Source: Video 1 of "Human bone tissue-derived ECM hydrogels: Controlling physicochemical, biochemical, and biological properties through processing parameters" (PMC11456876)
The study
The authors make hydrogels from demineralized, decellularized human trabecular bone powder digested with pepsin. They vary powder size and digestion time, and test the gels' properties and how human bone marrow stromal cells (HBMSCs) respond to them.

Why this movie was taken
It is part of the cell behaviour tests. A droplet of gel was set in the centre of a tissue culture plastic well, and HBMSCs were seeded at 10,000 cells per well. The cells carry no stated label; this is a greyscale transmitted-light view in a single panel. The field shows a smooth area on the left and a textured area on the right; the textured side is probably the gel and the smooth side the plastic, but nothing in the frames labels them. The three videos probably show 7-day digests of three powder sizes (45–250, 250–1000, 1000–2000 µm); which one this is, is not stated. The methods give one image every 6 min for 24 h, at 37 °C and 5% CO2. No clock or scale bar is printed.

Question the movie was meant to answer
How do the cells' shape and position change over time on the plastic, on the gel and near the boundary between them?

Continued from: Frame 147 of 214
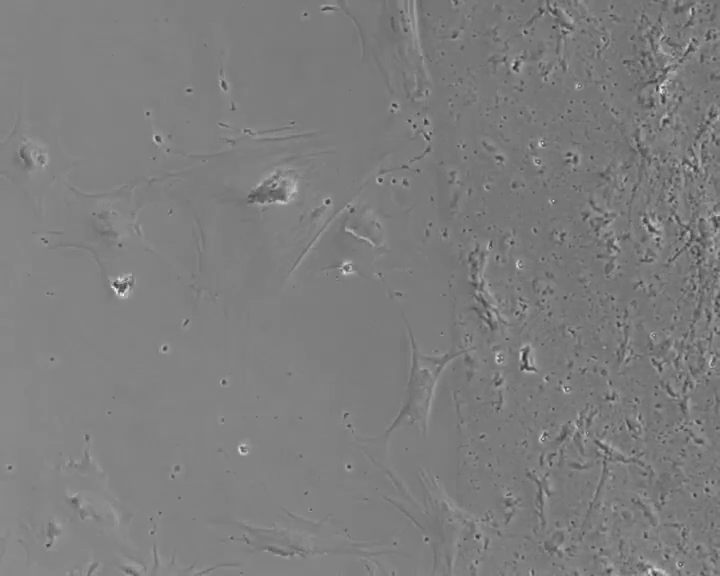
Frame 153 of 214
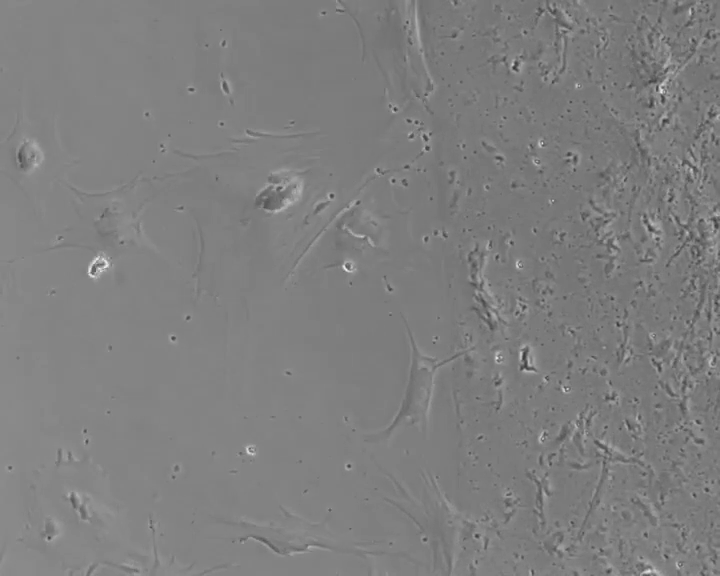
The large cell on the plastic keeps drawing its centre together, but its attachments are not failing. Its ragged perinuclear mass loses its sharp, flat edge and becomes a smoother oval over the interval, shifting slightly gel-ward, while the cord and far-side folds stay largely in place. Cortical tension acting against anchored margins fits better than wholesale detachment; early mitotic rounding is possible, but no chromosomes or division are visible. The far-left cell's centre similarly becomes a compact oval.

The blebbing cell changes shape at almost every step and moves away from the gel, mostly after the first two intervals. The thin neighbour's edge beside it is reshaped at the same time, so it may be towed rather than crawling. Sustained blebbing without spreading suggests pressure-driven protrusion over weak adhesion.

The branched border cell narrows its body, and its gel-side arm thins to a taut strand that spans the margin and ends on the gel. The cell is thus tensioned between the two surfaces, with its body still on the plastic. The bottom spindle raises a sharp fold along its lower edge, probably a ruffle or contracting margin. The gel-side pattern barely changes.

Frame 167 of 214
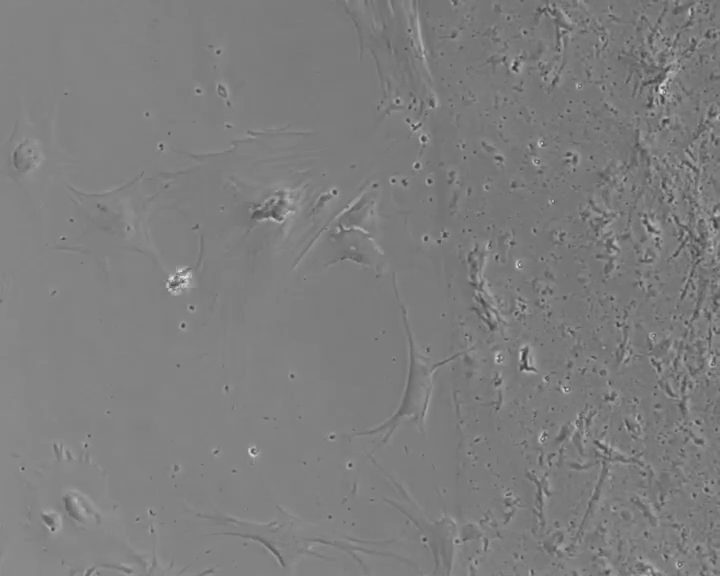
Weakly anchored cells are now changing state while the spread cells keep remodelling. The blebbing cell reverses course and moves gel-ward for about an hour, then stalls against the large cell's far margin. Its outline switches between lobed, compact and ragged. The thin neighbour withdraws its rear arm and sends a concave-edged extension to it, so towing or riding on that neighbour fits better than independent crawling.

In the pair, the long-rounded cell loses its bright body abruptly near mid-interval, and a thin, folded sheet appears there. This is probably late spreading, so its rounding did not mean it was dying.

The large cell's perinuclear region turns from oval to ragged, making early mitotic rounding less likely. Its cord holds, but the fine process to the gel margin breaks up, ending visible contact there.

The topmost border cell broadens over the plastic with streaks parallel to the gel edge, probably actin bundles. The branched cell lengthens its plastic-side arm and its upper arm, which reaches the pair's folded sheet, while its gel-side strand stays anchored past the margin. Its lower neighbour draws in the fan of processes it held on the plastic. No cell body crosses.

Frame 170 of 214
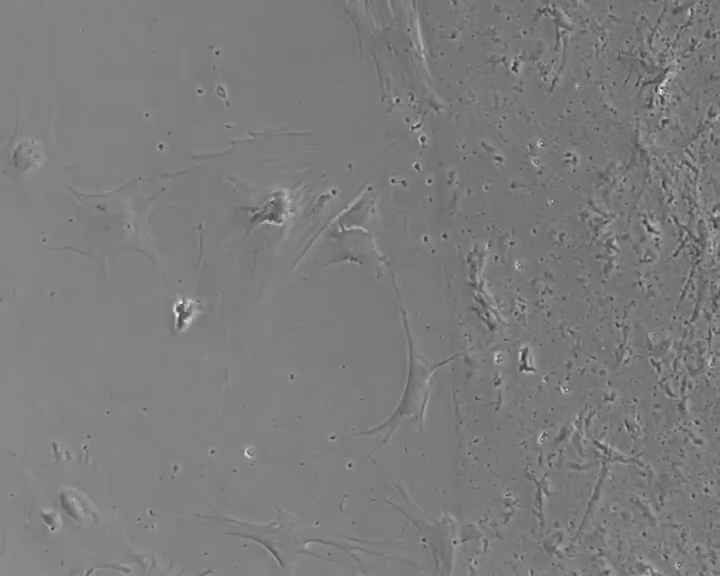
The blebbing cell ends its stall and moves along the open plastic, away from its thin neighbour. It creeps first, jumps in the second interval, then slows, while its body goes from compact and lobed to curved, then to a dense spine with a paler flank facing the gel. Sustained cortical contraction with weak adhesion could produce this. It covers two particles in its path, which may be lifted, engulfed or merely hidden. Because the neighbour's extension does not advance with it, the towing idea is weaker here, although a recoil after release is possible.

The neighbour also makes its far lower margin clearer and slightly longer, so its rear withdrawal was not permanent.

The large cell's perinuclear mass becomes more compact with a sharper bright rim, while its cord holds; faint lines below it fade, perhaps retraction fibres letting go. The lowest border cell shortens its process toward the branched cell, which keeps the end of its arm on the gel. The gel side is essentially unchanged, and no cell body crosses.

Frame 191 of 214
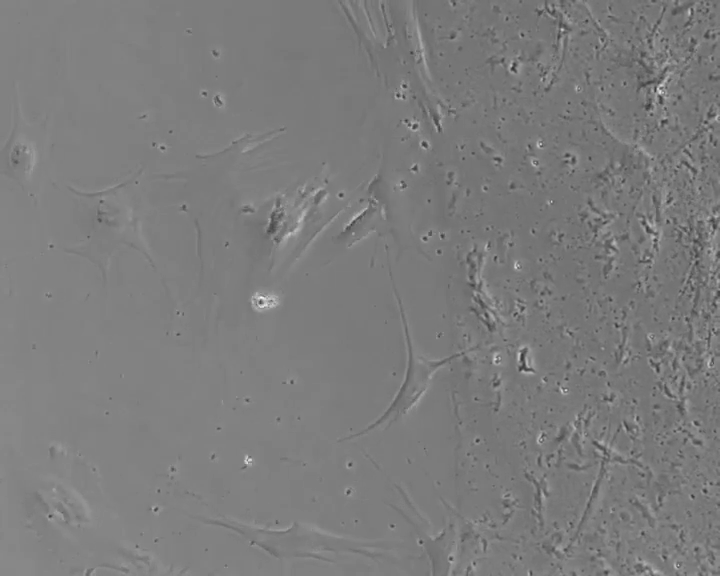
The blebbing cell is exploring without settling, and it now meets the large cell instead of its thin neighbour. It moves gel-ward quickly at first, turns toward the large cell's perinuclear region, comes closest around mid-interval, then backs away, staying bright and changing shape throughout. A particle appears where it had stood, so it probably covered or shed that material rather than engulfing it.

The large cell reverses its compaction. Its perinuclear mass first extends a tapered point toward the visitor, then opens into ridges parallel to the cord. Contact may pull on it, but internal tension realigning along existing bundles explains this equally well. Nearer the gel, the pair's folded sheet gathers into a narrower band.

The lower-left cell's thick centre flattens into a folded sheet, and the far-left one becomes spindle-like, so both are adhering more broadly or polarising. The branched border cell merges its lower prongs into one smooth arm and keeps its gel-side anchor.

The topmost border cell now reaches across: its tip widens past mid-interval into a small sheet covering most of a rounded cell's width of gel, then narrows, leaving a fragment there. This is probing, as the body stays on the plastic. On the gel, a fine curved edge sharpens from mid-interval, favouring a tensed cell edge over fixed matrix.

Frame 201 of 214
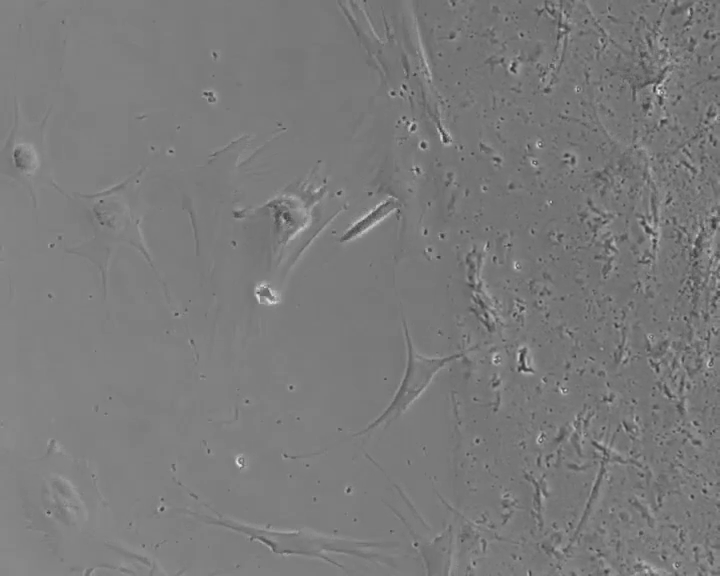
The branched border cell is redistributing its adhesions while its hold on the gel stays in place. Its upper arm thins and shortens, mostly by mid-interval, leaving a faint strand along its old path. Its plastic-side arm later reaches outward as a fine, tapering process. Myosin contraction after the upper anchor weakened, with new protrusion opposite, would explain this exchange, but its body barely moves.

In the large cell, the perinuclear ridges become a rounded mass with a point drawn away from the gel, so their alignment with the cord was temporary. Nearer the gel, the pair's folded sheet contracts into a smooth, straight bar parallel to the cord by mid-interval, then persists. This is probably one of the pair's cells pulled into a narrow spindle between two anchors, since the old sheet is no longer visible beside it.

The blebbing cell edges back to the large cell's lower end, then stalls while still changing shape, so contact recurs without spreading. The topmost border cell lengthens its narrow tip along and slightly over the gel edge. On the gel, the curved edge persists while a sharp ridge extends from it, consistent with an elongated cell lying on the matrix. No cell body crosses.

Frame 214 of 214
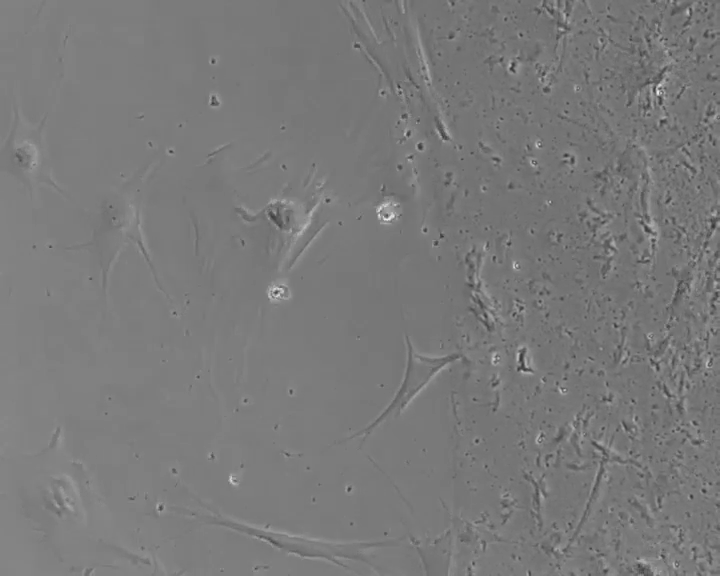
Contraction dominates the end of the movie, most sharply in the spindle that formed from the pair between the large cell and the gel. Its smooth bar first tapers away from the gel, then between frames 211 and 212, within one nominal 6-minute interval, collapses into a bright, round body at its gel-side end. Loss of its far anchor would explain the recoil; mitotic rounding or dying is possible, but no division is visible.

The branched border cell reverses its plastic-side probing: the fine process withdraws, leaving a stationary fragment. Its gel-side arm loses its thin end and thickens into a blunt tip that still holds just past the margin. The bottom spindle becomes smoother and slimmer, as tension along its axis would produce. The blebbing cell stays at the large cell's lower end, rounder but still unspread.

On the gel, cells contract too. At the far right a fan of strands narrows into a dense spindle, and the cell beside it keeps an elongated body with a sharp ridge. Fixed matrix specks around them hold still, so these are probably cells rather than matrix fibres. The topmost border cell keeps its tip slightly over the gel edge, but no cell body crosses by the end.

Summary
Human bone marrow stromal cells attach through integrins, spread by actin assembly, then use myosin tension to shape themselves between adhesions. That is known from other work; no molecules are labelled here. Times are nominal, at 6 min per frame.

Cells began compact, and one loosely held cell vanished within 6 min. On the plastic, the large cell extended lamellae on several sides by 36 min, formed a broad disc by about 1.1 h (frame 12), and thinned almost beyond detection by 4 h. Several gel and border cells flattened within the first 1.7 h, and two on the gel widened into granular patches by about 2.5 h. The uppermost gel cell lost its rim only slowly, between about 3 and 8 h.

From about 5.5 h, tension probably dominated: margins became concave, and arms, cords and spindles formed on both surfaces. The large cell's cord drew back from the gel margin by 10 h, and its centre compacted around 14.6–15.2 h, then reopened. Near the end, one plastic spindle recoiled into a sphere within 6 min (frames 211–212). No division was visible.

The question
The movie answers partly. On plastic, most cells went from round to flat to angular, branched or spindle-shaped, with little net body movement (frames 1, 12, 101, 214); the blebbing cell roamed without spreading. At the boundary, bodies stayed on or moved toward the plastic, but processes crossed: a fine one at frames 84–90, the lower border cell's tip by frame 118, the branched cell's arm from about frame 124, and the topmost cell's tip from about frame 183. Each reached roughly half to one rounded-cell width onto the gel. On the gel, cells flattened (frames 12–38), then formed strands and spindles (frames 101–214), though matrix texture blurs their outlines. With few cells and one field, no rate comparison between surfaces is justified.

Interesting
First, the gel edge may both guide and anchor cells. Border cells lengthened along it and held it with taut arms, yet none moved its body across. In the two companion movies, spindle cells near the border also lie roughly along it by the last frame. This could reflect a step in height, stiffness or ligand. Confidence is moderate for the alignment, low for the cause. Test: compare inert-gel and stiffness-matched edges, and track many cells.

Second, gel cells probably elongate after spreading. The slender strand on the lower gel appeared around frames 63–77 where a compact cell had flattened and put out a short process (frames 12–20). At the far right, strands arose over two spread cells and later narrowed into spindles. Traction-aligned collagen remains possible. Confidence is moderate. Test: label membranes and actin, with collagen reflection imaging and embedded beads.

Third, one cell blebbed and roamed for hours without spreading, moving about six rounded-cell widths from frame 153 to the end and repeatedly meeting the large cell. Weak adhesion or slow death could explain this; confidence is high for the behaviour, low for the cause. Test: add viability and caspase reporters, then block myosin or ROCK.

